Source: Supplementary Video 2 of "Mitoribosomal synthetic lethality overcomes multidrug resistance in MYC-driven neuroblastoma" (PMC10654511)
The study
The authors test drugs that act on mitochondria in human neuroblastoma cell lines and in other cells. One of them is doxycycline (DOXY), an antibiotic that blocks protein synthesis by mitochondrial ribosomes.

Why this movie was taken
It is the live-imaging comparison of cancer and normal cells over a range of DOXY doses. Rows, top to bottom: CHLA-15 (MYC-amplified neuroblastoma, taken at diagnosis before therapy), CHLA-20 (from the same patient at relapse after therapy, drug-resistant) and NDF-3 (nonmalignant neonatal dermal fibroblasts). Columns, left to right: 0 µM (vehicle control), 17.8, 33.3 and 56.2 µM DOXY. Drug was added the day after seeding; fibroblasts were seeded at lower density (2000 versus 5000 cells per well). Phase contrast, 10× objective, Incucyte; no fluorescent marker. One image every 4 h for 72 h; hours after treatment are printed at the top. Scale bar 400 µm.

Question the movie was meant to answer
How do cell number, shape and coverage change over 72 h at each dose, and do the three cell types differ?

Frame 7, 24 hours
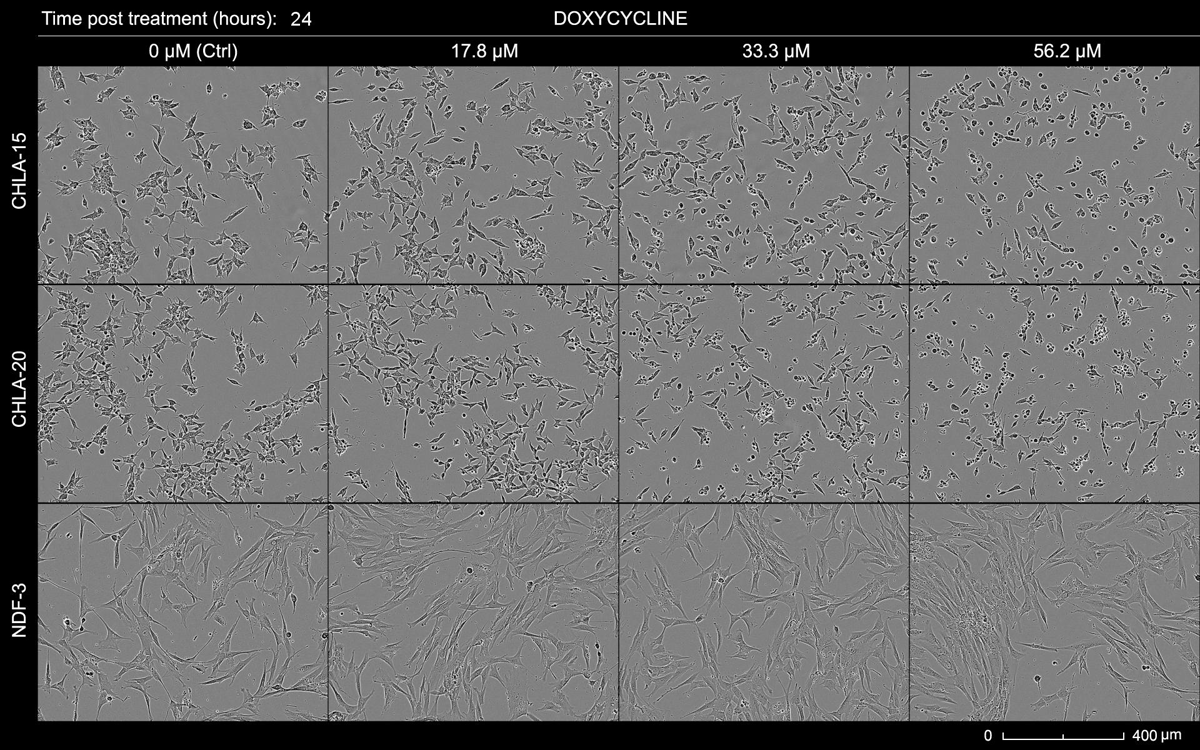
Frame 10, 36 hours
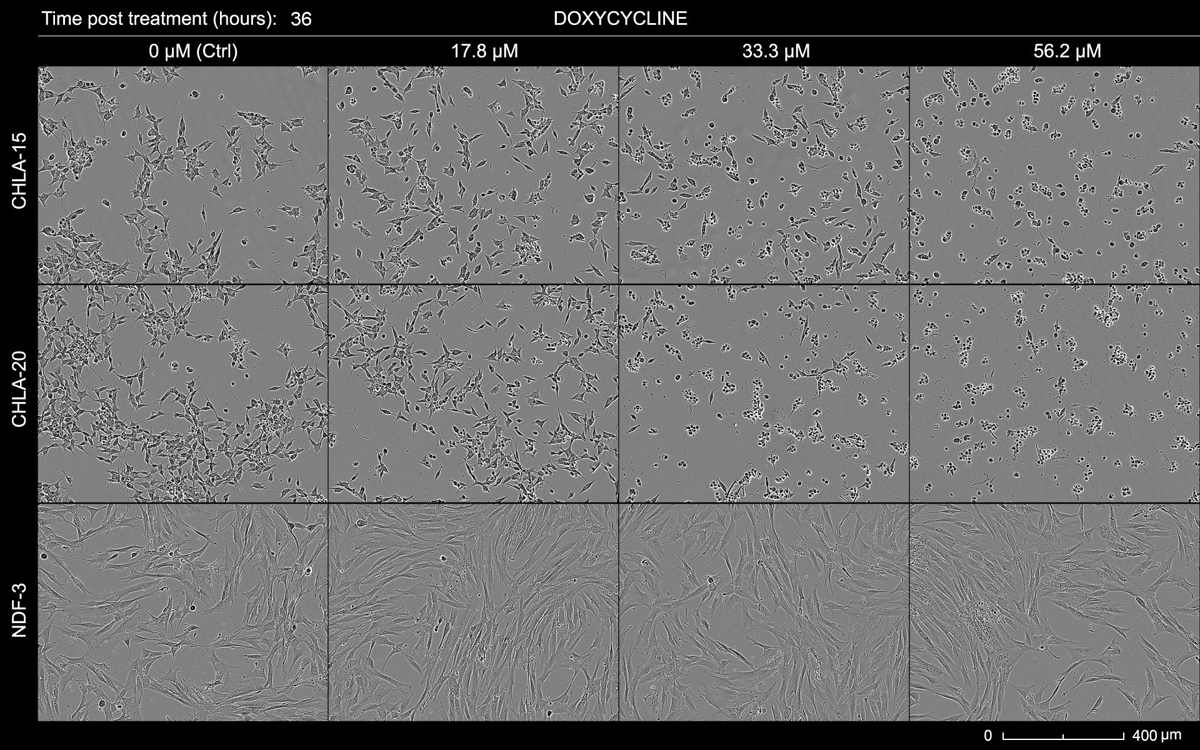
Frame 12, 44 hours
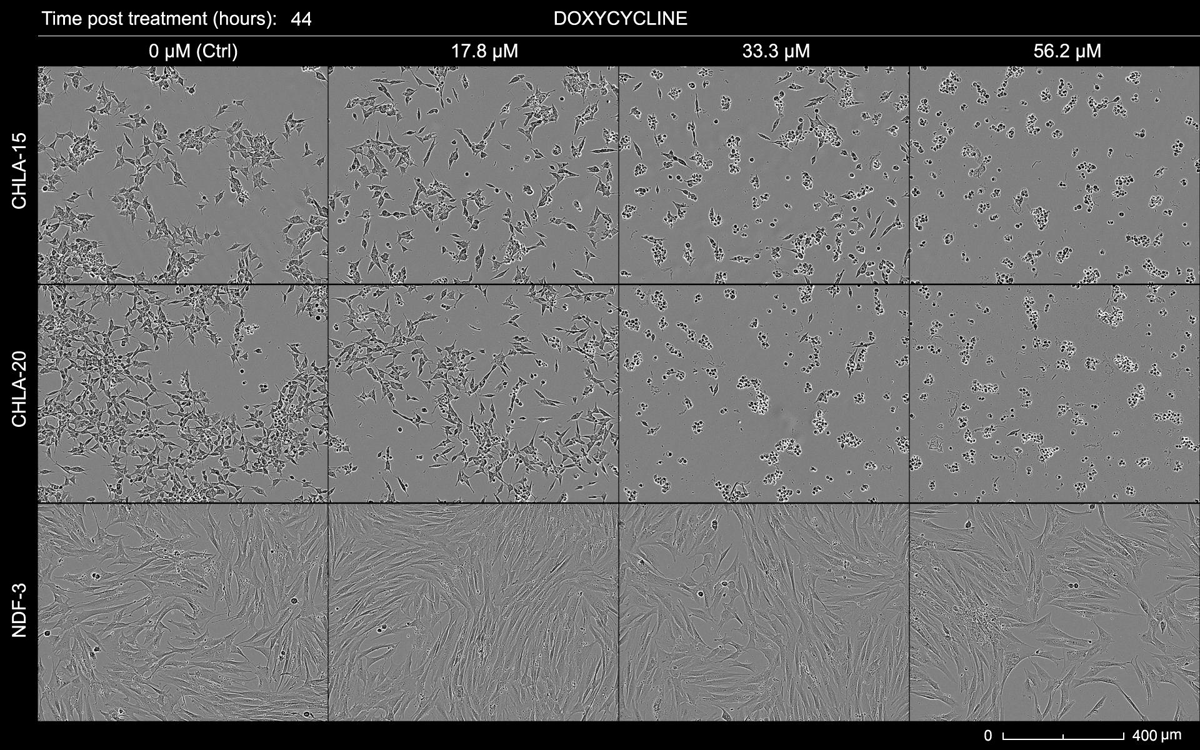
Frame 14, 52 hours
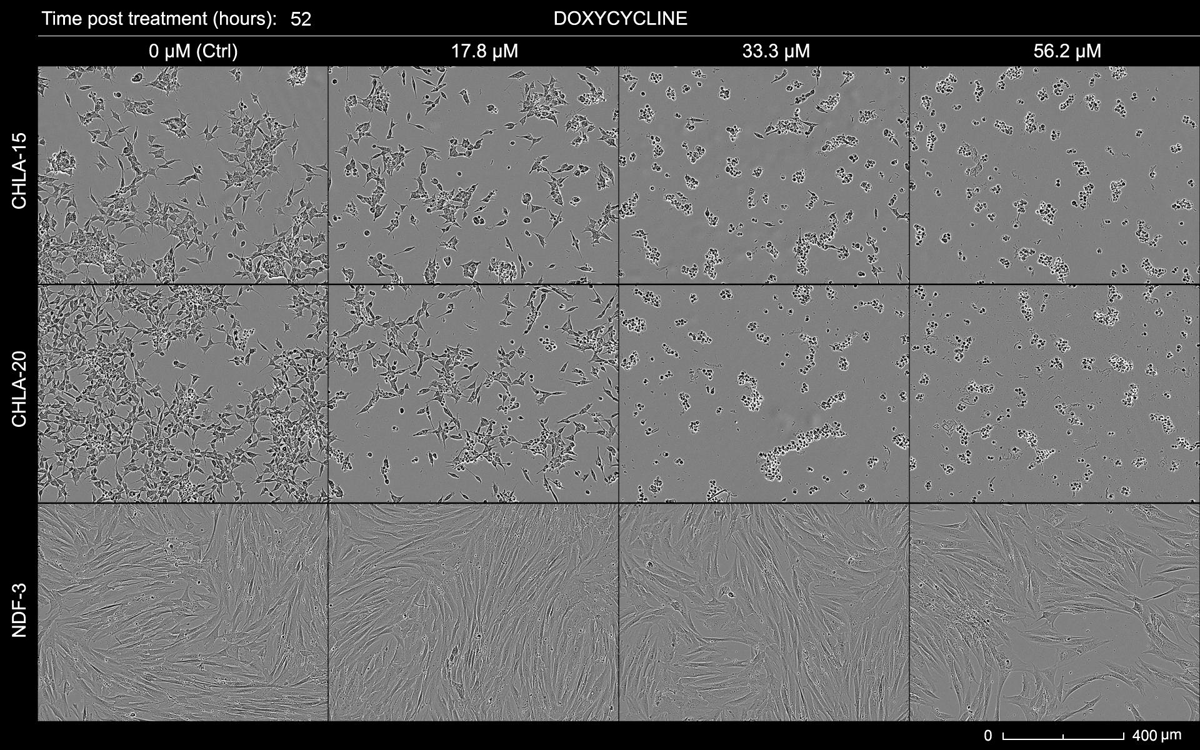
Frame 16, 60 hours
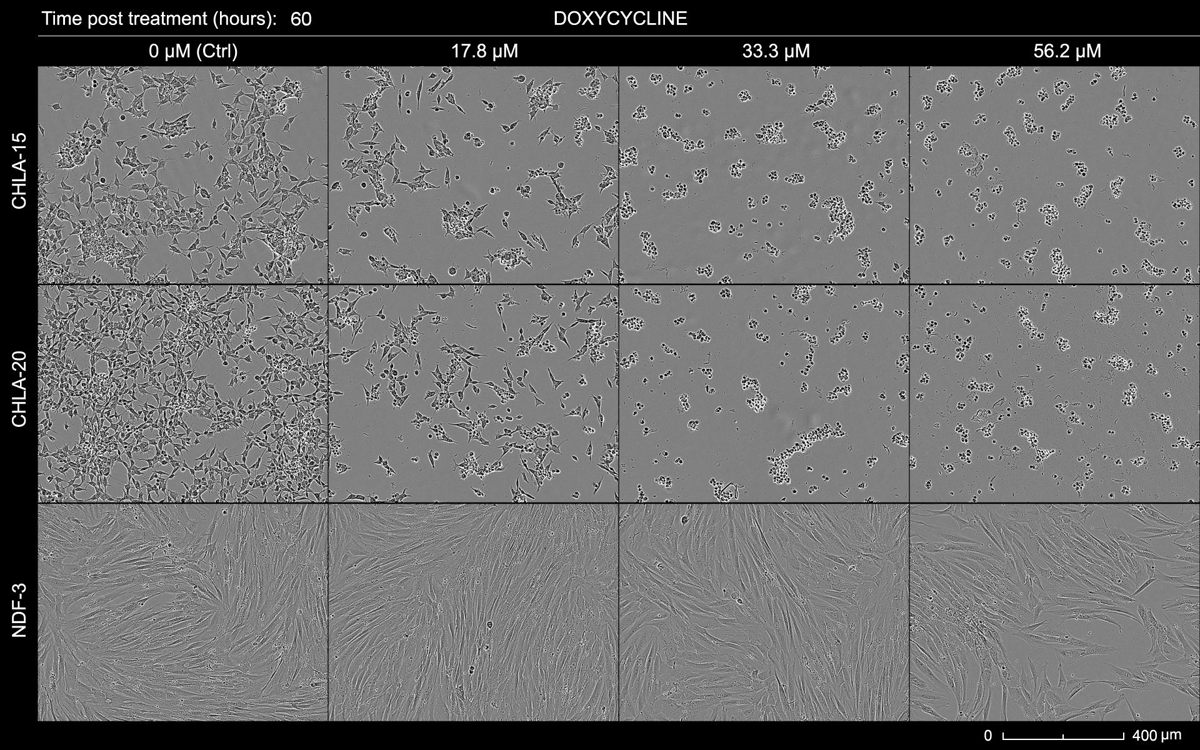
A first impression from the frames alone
The drug-resistant relapse line collapses before the diagnosis line from the same patient, and its control also fills space sooner. Seen: CHLA-20 is almost all rounded at 36 h at 56.2 µM and mostly rounded at 33.3 µM, while CHLA-15 still has spread cells at both doses. Untreated CHLA-20 expands from about 32 h, whereas untreated CHLA-15 gains ground only after about 44 h. Inference: faster division may dilute old respiratory complexes sooner. Therapy may instead have selected for greater dependence on respiration, a collateral sensitivity. The two explanations predict different results if division is stopped. With one field per condition, local density is a confounder.

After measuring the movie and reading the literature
Relapse line rounds up only slightly sooner
In one doxycycline movie the relapse-derived neuroblastoma line loses its spread shape at most a few hours before its diagnosis partner, significantly only by some measures at the middle dose, and the paper's own replicate growth curves already plot both this small shift and the relapse line's faster untreated growth.

The two lines come from one patient: CHLA-15 at diagnosis, CHLA-20 at relapse. The first reader saw CHLA-20 collapse earlier under doxycycline and, untreated, fill space sooner. No cause could be tested: there are no division counts, respiration measurements, arrest experiments or replicate fields.

The control half holds in 2 of 2 movies. CHLA-20 rises from 26 to 42% covered area by 24 h while CHLA-15 stays near 31%, so the gap opens before the 32 h stated.

The collapse half holds only in part. At 33.3 µM, CHLA-20 keeps less spread area at 36 h at 3 of 3 thresholds, 2 of them significant, and reaches half-loss about 4 h earlier (0.3 to 7.4 h) or 8 h earlier when halos are included. At 56.2 µM the images show fewer spread CHLA-20 cells at 36 h and area returns to its starting value about 4 h earlier, but normalised half-loss differs by 0.6 h with an interval spanning zero. Only 1 of 6 bootstrap lags excludes zero and 3 of 6 have the opposite sign, including both tests of early loss. At 17.8 µM CHLA-15 goes first. The effect is about one 4 h frame, in one field per condition.

The paper already plots it. Fig. 2c, with replicates, shows CHLA-20 growing more when untreated and falling below its starting value a few hours sooner at both high doses before the lines converge (read by eye, wide error bars). The text does not mention the order and calls the response similarly efficient. Fig. 2c also shows CHLA-20 doing clearly worse at 17.8 µM, which this movie does not.

Neither proposed mechanism fits well. Dilution by division is weakened by doubling times that do not differ by MTT, by MT-CO1 that is not significantly reduced at the most lethal dose, and by stress signalling within 2 to 4 h in both lines. Respiration dependence is weakened by CHLA-20 being more resistant to phenformin and etomoxir and by fewer SYTOX-positive CHLA-20 cells at 72 h; stronger loss of sphere formation in CHLA-20 points the other way. Mdivi-1 gives no lag despite the same growth gap, though it is another drug. Dilution is already argued for cancer cells versus fibroblasts.

What remains is a small, probably ordinary line difference in rounding and clustering. The finding is real in part, already plotted, and its interpretation is not supported.

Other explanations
1. Faster division dilutes respiratory complexes. Needed test (divisions per cell, arrest before dosing): cannot be run. For: CHLA-20 covers area faster; the idea is in print. Against: MTT doubling times not different; MT-CO1 drops similarly in both lines at 12.5-25 uM but is not significantly lowered at 50 uM, where death is greatest; OMA1/ISR changes start within 2-4 h in both lines. About 8%.
2. Therapy selected for respiration dependence. Needed test (oxygen consumption, spare capacity): cannot be run. Against: CHLA-20 is 1.4- to 1.7-fold more resistant to phenformin and etomoxir; DOXY IC50 not lower; 72 h SYTOX excess at 50 uM lower, about 43 vs 67 points by eye; caspase-3 cleavage at 24 h no stronger. For: 24 h SYTOX excess at 50 uM about 28 vs 24 points, overlapping; spheres fall 3-fold vs 1.6-fold; SK-N-BE(2)C 21.6 vs SK-N-BE(1) 28.6 uM. About 7%.
3. Single-field sampling or metric choice. For: 1 of 6 bootstrap lags excludes zero; order reverses at 17.8 uM. Against: same direction in Fig. 2c means at both high doses. About 12%.
4. Density. For: negative rho at 56.2 uM. Against: similar starting area, no consistent relation at 33.3 uM. About 3%.

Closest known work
PMC10654511 (source, opened) is nearest: Fig. 2c plots the same comparison; only a verbal remark on the order is missing.
PMC7063048 (opened): assumes faster loss of mitochondrially made proteins through cell division in cancer cells than fibroblasts, i.e. the dilution idea; no relapse pair, no rounding.
PMC5868058 (opened): DOXY induces ATF4/PUMA apoptosis only in stem-like prostate cells with high OXPHOS; other cancer and culture.
PMC6044389 (opened): CHLA-15/CHLA-20 spheroids under radiotherapy; no mitochondrial drug.
PMC9185889, PMC10349040 (not opened, search entries): resistance-linked collateral vulnerabilities or OXPHOS reliance.
Left as new: nothing beyond wording the plotted order.

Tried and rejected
Halo/dark ratio: 8 h lag at 56.2 uM but responds to clustering, and reverses at 17.8 uM. Return to 0 h area: 4-9 h lag at both high doses, but depends on how far cells spread in the first 4 h; normalising to the 4-12 h plateau shrank or reversed it. Component counts merge with confluence, not used. Mdivi-1 as a generic test of 'faster line collapses sooner': half-loss 48.4 vs 47.6 h (33.3) and 34.1 vs 35.0 h (56.2), no lag; a different drug, so weak evidence. The halo ratio never crossed its threshold in any treated mdivi-1 field, so it is uninformative there. Searches on relapse pairs, OXPHOS dependence and dilution returned no direct report beyond the source.

